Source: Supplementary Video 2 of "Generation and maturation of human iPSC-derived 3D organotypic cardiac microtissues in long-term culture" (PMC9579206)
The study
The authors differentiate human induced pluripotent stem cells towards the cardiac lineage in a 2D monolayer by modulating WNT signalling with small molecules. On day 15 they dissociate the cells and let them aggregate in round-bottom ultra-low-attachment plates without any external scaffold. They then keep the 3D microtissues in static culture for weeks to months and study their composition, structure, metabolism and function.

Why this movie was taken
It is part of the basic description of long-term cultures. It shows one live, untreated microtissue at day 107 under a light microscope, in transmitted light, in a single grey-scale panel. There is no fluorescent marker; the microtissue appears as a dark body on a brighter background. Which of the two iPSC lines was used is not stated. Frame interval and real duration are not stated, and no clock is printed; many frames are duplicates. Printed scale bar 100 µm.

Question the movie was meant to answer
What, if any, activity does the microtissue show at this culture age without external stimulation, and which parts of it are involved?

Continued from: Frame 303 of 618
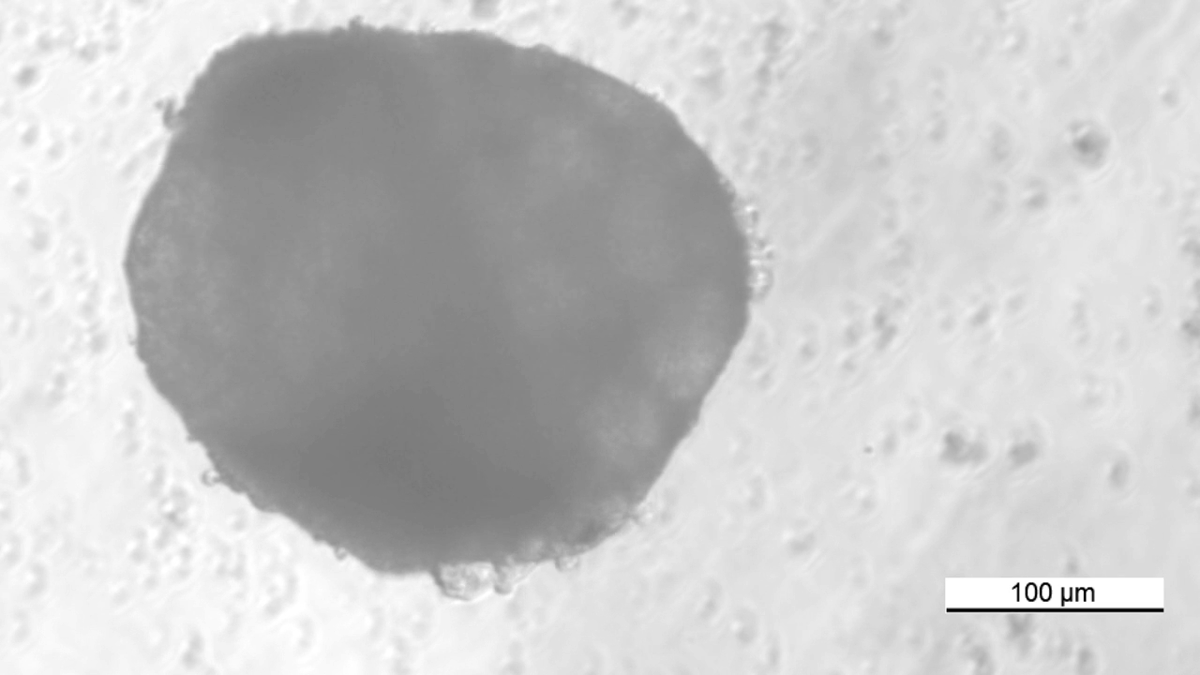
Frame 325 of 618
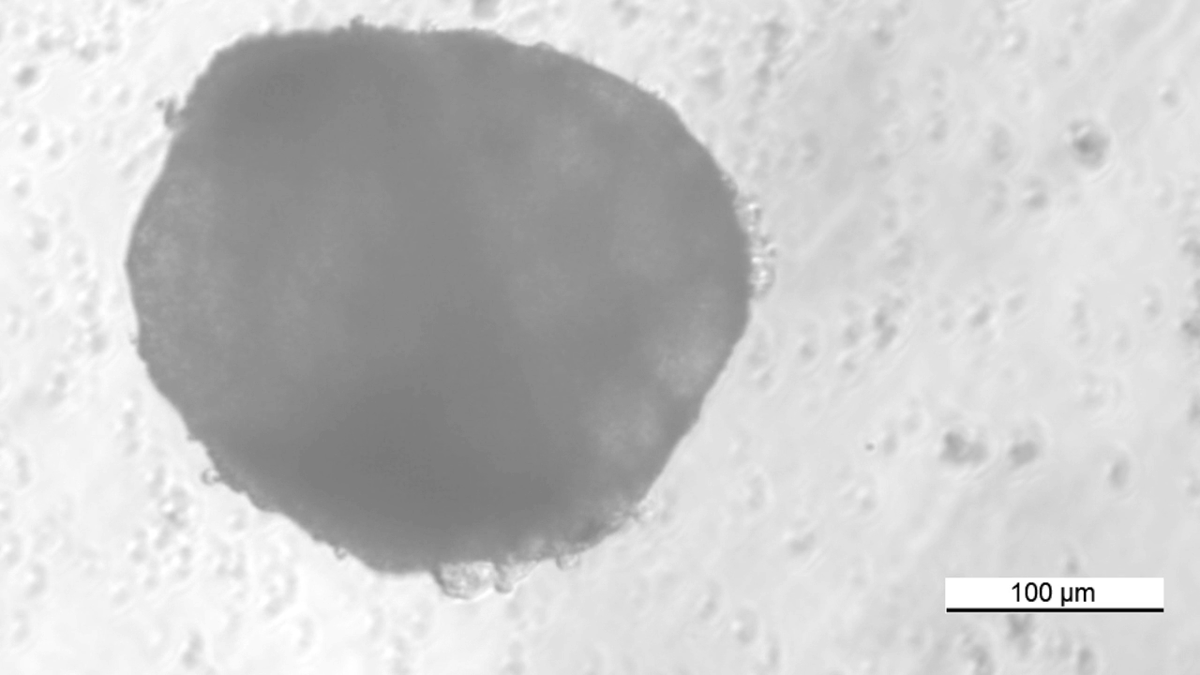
The microtissue completes the small remainder of its sixth relaxation and stays in diastole-like rest, with no new beat. The flank carrying the loose cells moves outward by about 1 µm, and the opposite margin comes in by a similar or smaller amount. The upper margin and lower blebs rise by about half a micrometre to their resting level. This supports the earlier reading that the flank was still slightly short of rest, and it resembles the slow tail after the fourth beat.

Such a late, gentle return probably reflects passive recoil and a slight roll of the whole body as the last cross-bridges detach. Slower calcium reuptake in some myocytes could look the same. The opposite margins move in the same direction, so width hardly changes, which favours a roll over regional lengthening.

The quiet tissue shows no after-twitch or retained shortening, so each beat still ends in full mechanical recovery.

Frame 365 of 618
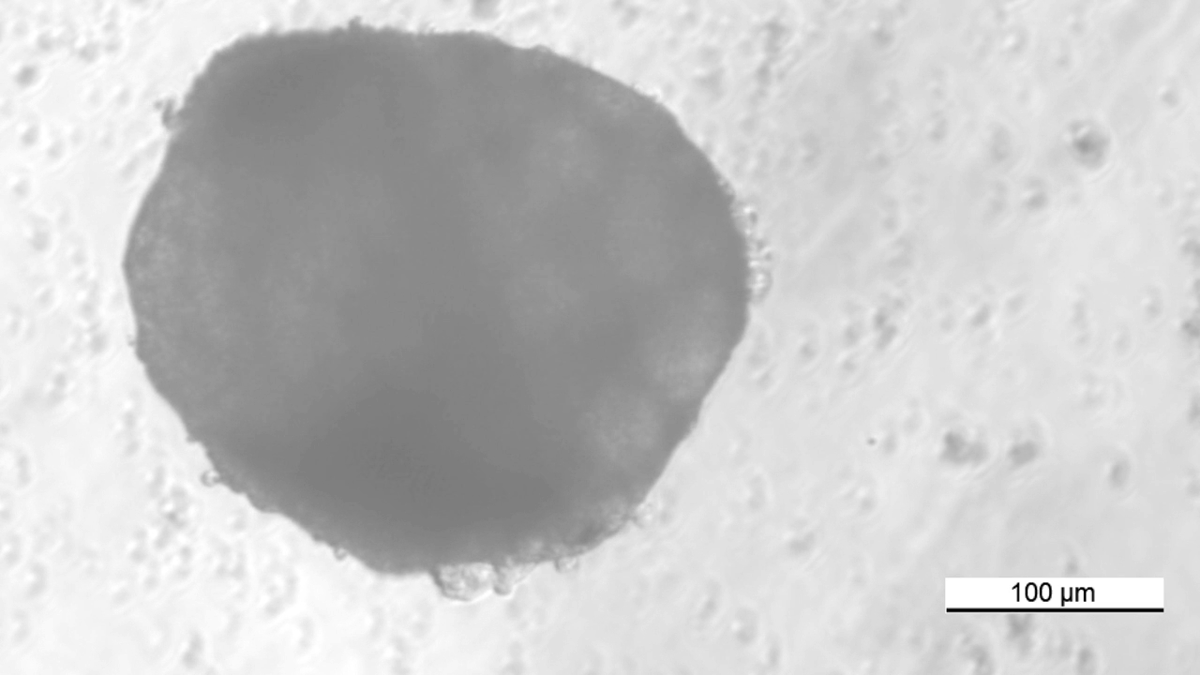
The microtissue beats a seventh time without stimulation and is in late relaxation by the end. After a steady rest, the upper margin is raised by about 4.4 µm, the flank carrying the loose cells is drawn in by about 2.4 µm, and the upper shoulder's pale area sharpens. In the next distinct image the upper margin has already dropped to about 1 µm below rest, yet the flank is still in by nearly 3 µm, its loose cells sit about 2.5 µm lower than at rest, and the opposite margin bulges by about 2 µm. By the end the flank has come back about halfway.

Both side margins are displaced the same way, so this late posture is mostly the body still turned, by about half a degree, before it rolls back. Some regions may also relax more slowly. The tail resembles those after the fourth and sixth beats, so a trailing flank is becoming a regular part of the cycle.

The long display of each posture comes from repeated images, and so does not show how long calcium keeps the cross-bridges engaged. The repeated deformation still points to one coupled myocyte network.

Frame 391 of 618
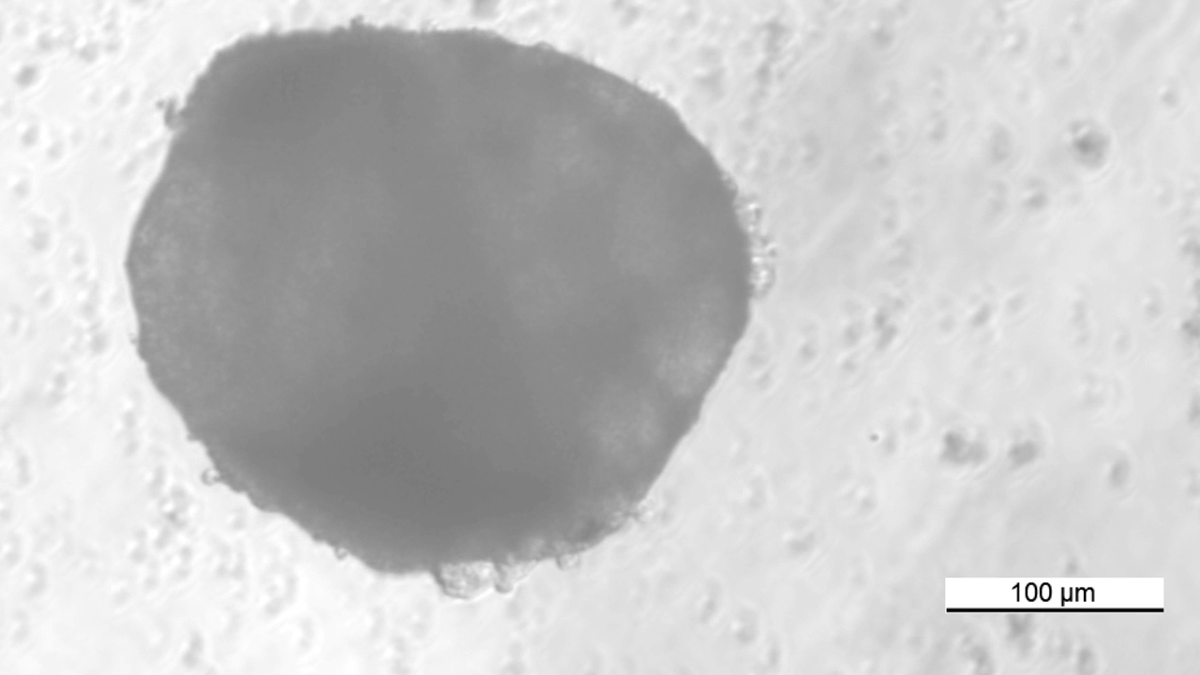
The microtissue finishes the seventh relaxation and then settles into a diastole-like rest, with no eighth beat yet. The flank carrying the loose cells moves out by about 1-1.5 µm and those cells ride up by nearly 2 µm, while the opposite margin comes in by about 1 µm. The upper margin and lower blebs also rise by about 0.7 µm. Nearly all of this occurs early, and the outline then stays steady.

The upward ride of the loose cells reverses their downward displacement at the last note, and almost every margin takes part, which favours a small roll back of the whole body over lengthening of the flank alone. Elastic recoil of cells and matrix, together with the last cross-bridges detaching, would probably drive it, though slower calcium removal in some myocytes cannot be excluded.

The same tail followed the fourth and sixth beats, so this late recovery seems to be a regular part of the cycle. The steady shape afterward shows no retained shortening or after-twitch.

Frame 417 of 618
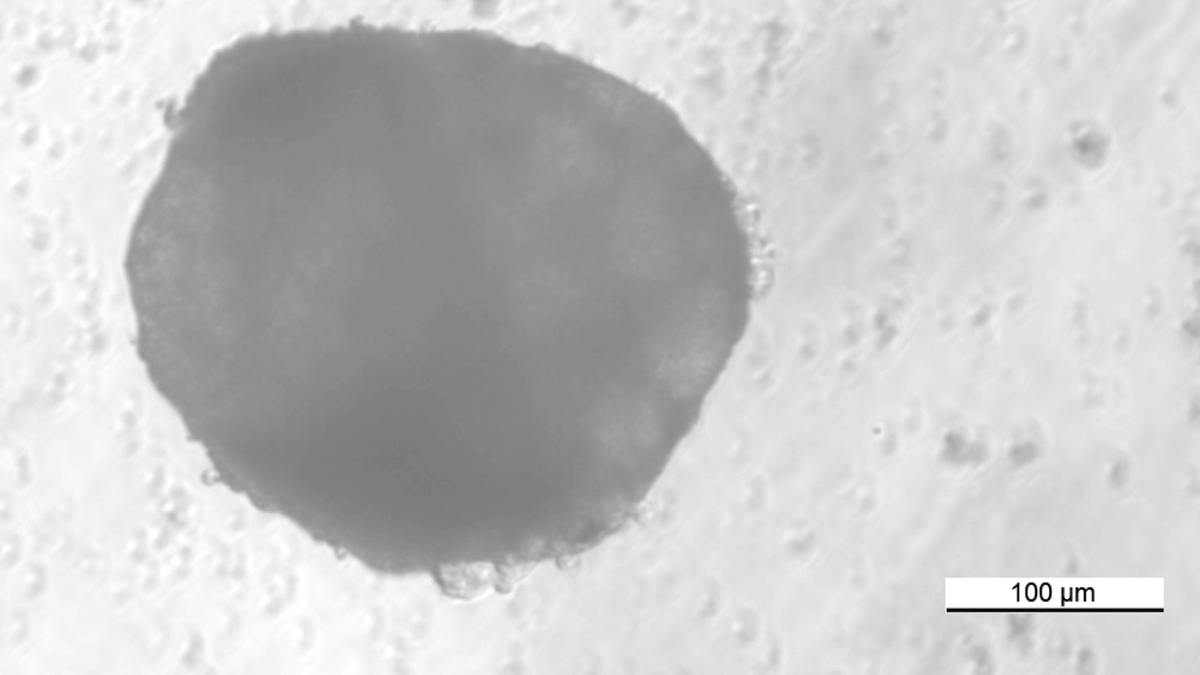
The microtissue beats an eighth time without stimulation and is in late relaxation by the end. Soon after the pause, the upper margin is raised by about 4.3 µm and the flank carrying the loose cells is drawn in by about 2.3 µm at its upper part and 3 µm lower down. The upper shoulder's pale area sharpens, the lower rim lifts by about 2 µm and the blebs slide nearly 2 µm toward the flank. The upper margin is next seen slightly below rest while the flank is still about 1 µm short; by the end that remainder is under 0.5 µm.

This is almost exactly the posture of the sixth and seventh beats, so much the same coupled network is probably recruited, with no weakening between beats caught at the same stage. The shortened shape seems held only because one image is repeated.

The upper margin and blebs slide in opposite sideways directions, again indicating rotation alongside shortening, so the most mobile margins need not contain the contracting cells. The trailing flank fits the body rolling back viscoelastically, though slower calcium removal in some myocytes is possible.

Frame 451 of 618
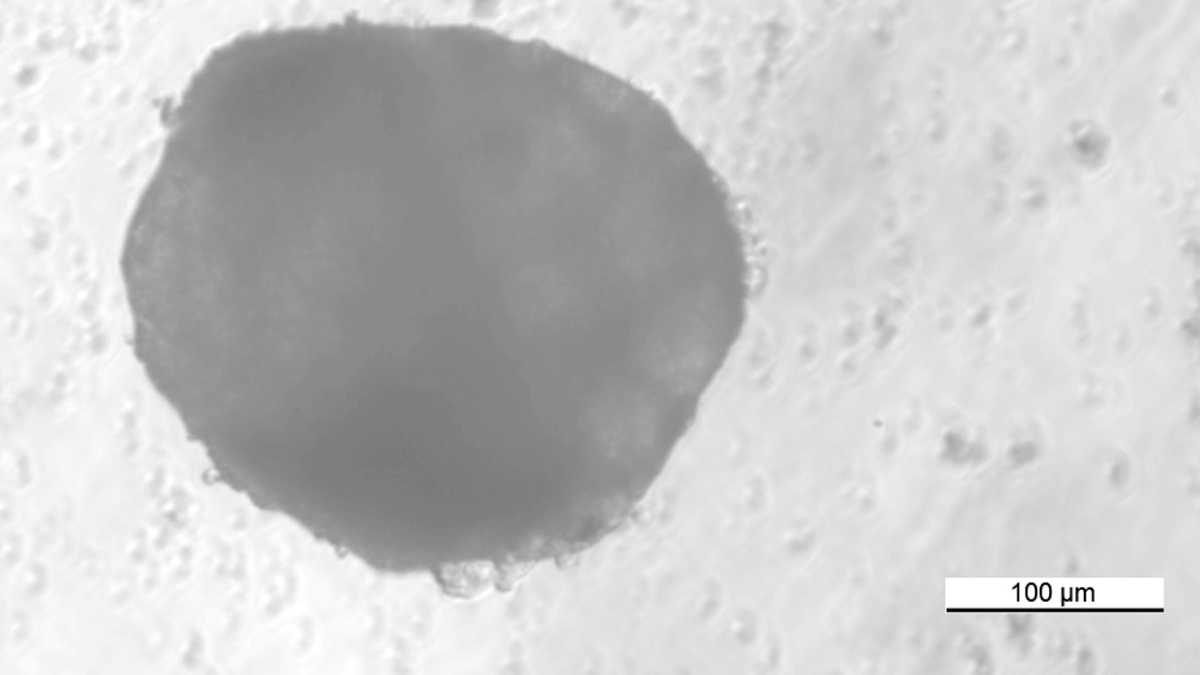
The microtissue completes a last remainder of relaxation, rests, then contracts a ninth time without stimulation and is still deformed at the end. The late outward return of the flank carrying the loose cells is only about 0.5 µm here, because most of it was over by the last note.

The contraction is caught on its way up: the upper margin is raised by about 1.7 µm, while the lower part of the flank and the lower part of the opposite margin draw in by about 2 and 1.5 µm. By the end the upper part of the flank is in by about 4 µm, the upper part of the opposite margin bulges by nearly 3 µm, and the upper margin, still up by about 2 µm, is probably already sinking, since its peak fell between the two images. The blebs are back near their resting place.

The upper margin moving before the flank need not mean that excitation started there. In monolayers of healthy human iPSC-cardiomyocytes conduction ran at about 9-11 cm/s [PMC7844414], which would cross this body in roughly 3 ms. The lag more probably reflects the body rolling as coupled myocytes shorten against viscoelastic tissue, so displacement overstates local shortening.

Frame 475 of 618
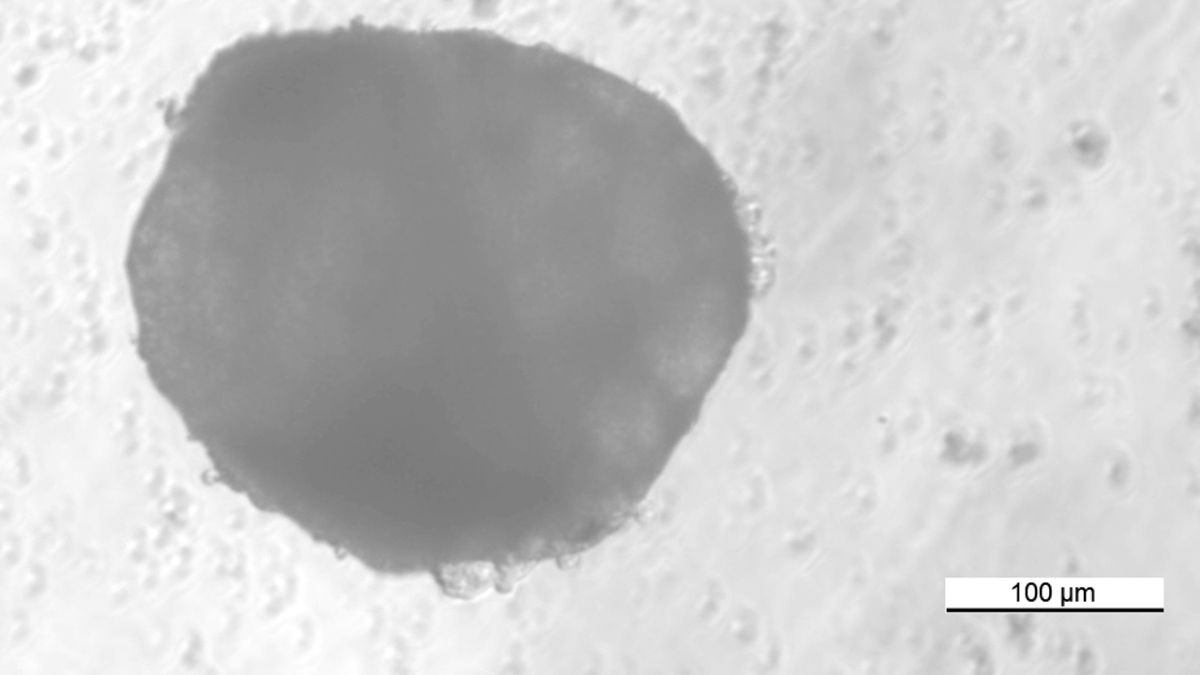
The microtissue relaxes from its ninth contraction in the order seen before, with no new beat. The upper margin drops by nearly 3 µm to just below rest, the upper shoulder's pale area fades, and the loose cells ride down by about 2 µm. At that point the flank carrying those cells has regained only about half of its 4 µm inward shift. By the last frame it is back at rest, its cells have ridden up again, and the opposite margin has come in.

The first part probably follows falling calcium and cross-bridge detachment across the coupled myocytes. The rest, in which both side margins shift the same way and width barely changes, looks more like the body rolling back than regional lengthening, although slower-relaxing myocytes remain possible.

The final return appears as a sudden step, but the half-relaxed posture is one repeated image and the drifting particle jumps forward when it ends. Intermediate stages were probably skipped, so the step does not mean that the body sticks and then slips. The sequence is consistent with the gradual tails of earlier beats.

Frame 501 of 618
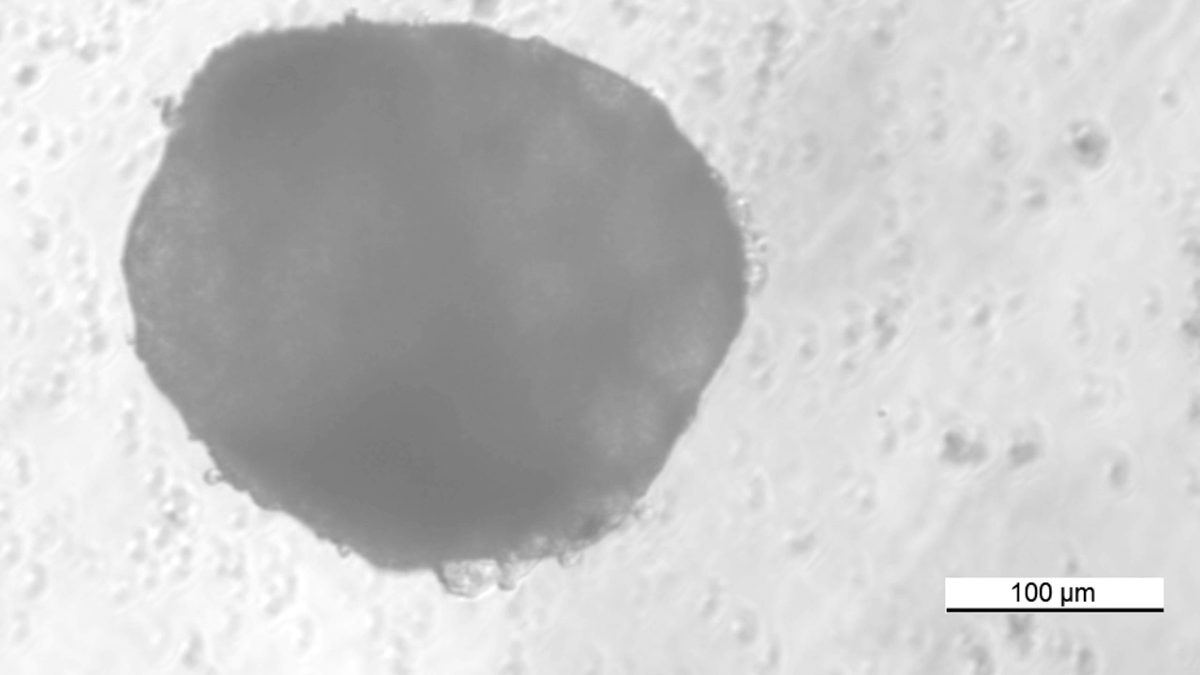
The microtissue contracts a tenth time without stimulation and is still deformed at the end. Three stages are caught. First the upper margin lifts by about 1 µm while the lower flank and lower opposite margin draw in by about 1.5 µm, so the body narrows from both sides. Next the upper margin reaches about 3.6 µm, the upper shoulder's pale area sharpens, and the flank carrying the loose cells is in by about 2 µm. Finally the flank reaches about 4 µm at its upper part while the upper margin has started to sink, to about 3 µm, and the upper part of the opposite margin bulges by about 2.5 µm. The blebs slide a little over 1 µm toward the flank.

This is the clearest view yet of the order within a contraction. An early inward pull from both sides suits real shortening; the later shift of both side margins in the same direction suits the whole body rolling as coupled myocytes pull against a viscoelastic load. Transmitted light shows neither calcium nor force.

The contraction seems to follow closely on the last recovery, but images were skipped there, so no unusually early beat or short refractory period can be claimed. The similar deformation suggests much the same network responded.

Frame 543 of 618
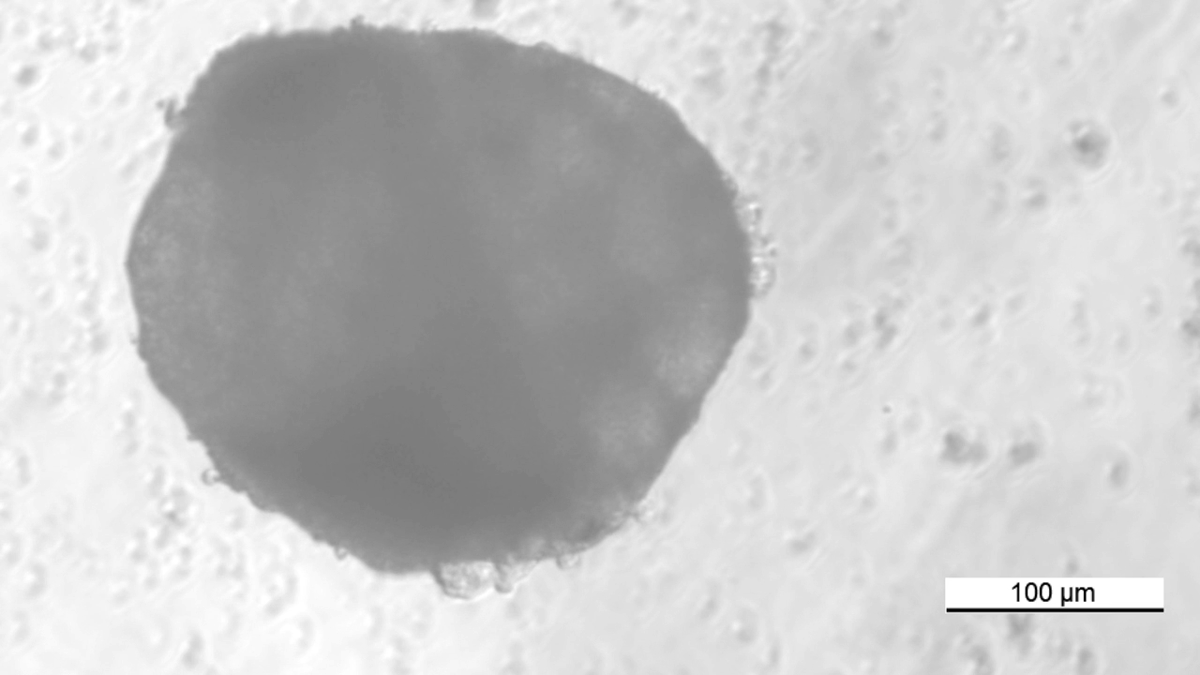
The microtissue relaxes from its tenth contraction and then rests, with no eleventh beat yet. The upper margin drops first, by about 3.6 µm to just below rest, the upper shoulder's pale area fades and the loose cells ride down. The flank carrying those cells has by then recovered more than half of its 4 µm shift; the remaining 1.6 µm returns in two smaller steps, and the opposite margin comes in alongside. The last 0.7 µm is recovered only about three quarters of the way through the interval, after which the outline is steady.

The first part probably follows calcium reuptake and cross-bridge detachment in the coupled myocytes. The trailing part barely changes the body's width, so it again looks mostly like the whole body rolling back viscoelastically, though slower-relaxing myocytes could contribute. The same order has followed earlier beats, so it is part of the normal cycle rather than a one-off slip.

The steady resting outline shows no visible residual shortening, while pacemaking myocytes are presumably drifting toward their next trigger.

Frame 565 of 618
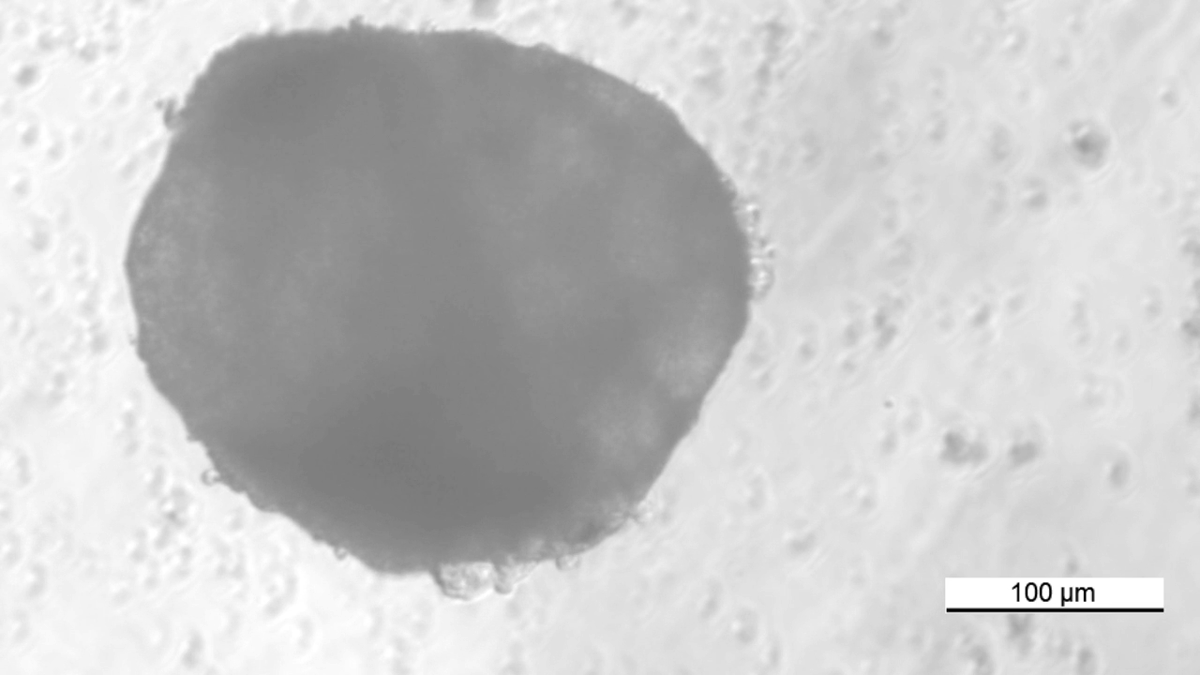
The microtissue beats an eleventh time without stimulation and is almost fully relaxed by the end. After a steady rest, the upper margin is raised by about 3.6 µm, the flank carrying the loose cells is drawn in by about 3.4 µm, the blebs slide about 2 µm toward it, and the upper shoulder's pale area sharpens. The next distinct image shows the upper margin already about 1 µm below rest, with the upper part of the flank still about 1.6 µm short and its loose cells 1.7 µm low. By the end both are within about 0.5 µm of rest.

The flank therefore trails the upper margin once more, as after the ninth and tenth beats. A lag that recurs in each well-sampled relaxation belongs to the ordinary cycle: probably the body rolling back as cross-bridges detach and tissue recoils, or some regions relaxing later.

The contracted shape looks brief because only one image of it is shown. That says nothing about a shorter calcium transient, which transmitted light could not show. The repeated deformation again suggests that one trigger recruits much the same coupled myocytes.

